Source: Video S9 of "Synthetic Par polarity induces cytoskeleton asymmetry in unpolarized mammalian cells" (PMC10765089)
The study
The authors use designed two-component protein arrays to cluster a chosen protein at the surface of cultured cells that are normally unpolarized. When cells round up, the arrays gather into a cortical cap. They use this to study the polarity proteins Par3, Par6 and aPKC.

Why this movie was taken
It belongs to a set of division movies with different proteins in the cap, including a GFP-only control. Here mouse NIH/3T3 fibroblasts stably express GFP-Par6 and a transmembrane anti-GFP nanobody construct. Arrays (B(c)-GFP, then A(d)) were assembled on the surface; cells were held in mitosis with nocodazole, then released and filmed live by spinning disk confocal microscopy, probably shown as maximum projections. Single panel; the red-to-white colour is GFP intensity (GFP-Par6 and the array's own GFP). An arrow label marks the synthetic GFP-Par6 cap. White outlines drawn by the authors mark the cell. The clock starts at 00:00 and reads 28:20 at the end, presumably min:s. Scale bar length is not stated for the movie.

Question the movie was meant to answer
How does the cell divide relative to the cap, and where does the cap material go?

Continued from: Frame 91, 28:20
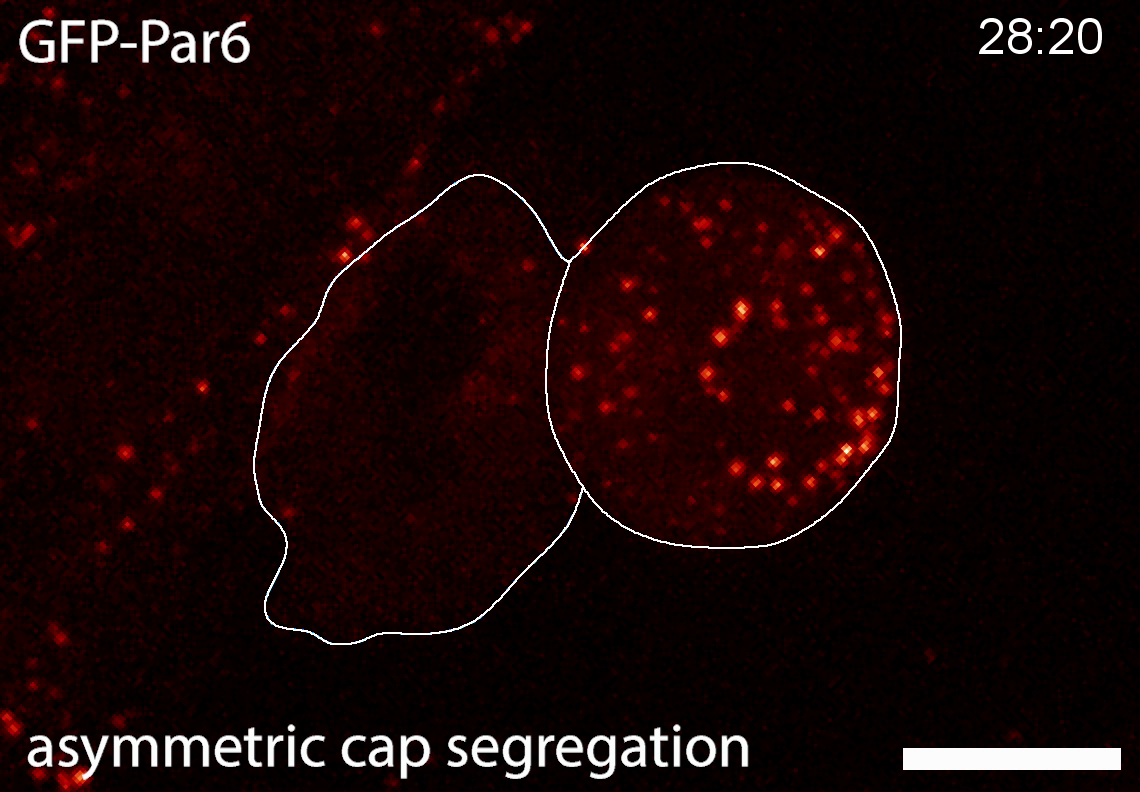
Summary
Extracellular protein arrays cluster a transmembrane nanobody, which presumably holds GFP-Par6 beneath the membrane. In this rounded mitotic fibroblast the clusters have gathered on one side, giving an unpolarized cell an artificial cortical axis. The cap stays compact at 00:00, 05:40 and 11:20, while the cell is unfurrowed, so large clusters evidently did not spread freely around the cortex. By 17:00 the cell had elongated and furrowed across the cap axis, presumably through an actomyosin ring positioned by the anaphase spindle. By 22:40 two daughters press together, one holding nearly all the bright foci. The cap has meanwhile loosened into scattered foci, probably as the cortex reshaped, although some may have been endocytosed. At 28:20 the bias persists, because the closed furrow limits exchange between the daughters' surfaces. Diffuse signal, probably unclustered GFP-Par6, remains in both but is weaker in the sister, where a dark region, probably the reforming nucleus, has appeared. The array also carries GFP, so the foci report cap inheritance more directly than Par6 inheritance.

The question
The movie clearly answers where the cap goes in this cell: nearly all of it enters one daughter. The 00:00 to 11:20 frames show the one-sided cap, 17:00 shows the furrow crossing its axis, and 22:40 and 28:20 show the unequal inheritance. Orientation is answered only partly. The cap centre lay about 25° off the later division axis at 11:20 and within about 10° of it at 17:00, so the cap or the whole cell turned as division began; the unlabelled spindle may also have rotated or already been aligned. In the study's GFP-only movie the cell divided at nearly a right angle to its cap direction, the furrow cut through the cap and both daughters received foci. That contrast favours a Par6 effect over clustering alone, but it is one cell of each, and a causal claim needs many.

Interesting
1. The cap faces away from the neighbouring cells, and the cell extends into that free space: the uncapped pole stays nearly in place while the capped daughter moves outward. I am confident of the geometry, but not its cause. Neighbour contact or adhesion might orient both cap and spindle. Cells with Par3 or aPKC caps in the companion movies also give the cap to one daughter with no labelled neighbour beside them, so contact seems not to be required there. Micropatterns that uncouple contact from cap position would test this.

2. The compact cap becomes dispersed foci during division: its spread relative to cell size doubles between 11:20 and 17:00, then levels off by 22:40. The loosening is clear; the mechanism is not. Cortical expansion, flow or endocytosis could each contribute. Three-dimensional imaging with membrane and F-actin markers, plus acid-wash or quenching tests for surface array, would separate them.

3. The uncapped sister enlarges its outline by about a quarter between 17:00 and 22:40 and is lobed by 28:20, while the capped daughter stays round. Earlier respreading is plausible, but a Par6 effect is a guess; the sister's contact with neighbours could explain it. In the companion Par3 movie the capped daughter is again the more compact one, and in the GFP-only movie both daughters, which share the cap, respread. Spreading times in many pairs, including GFP-only caps, would test this.

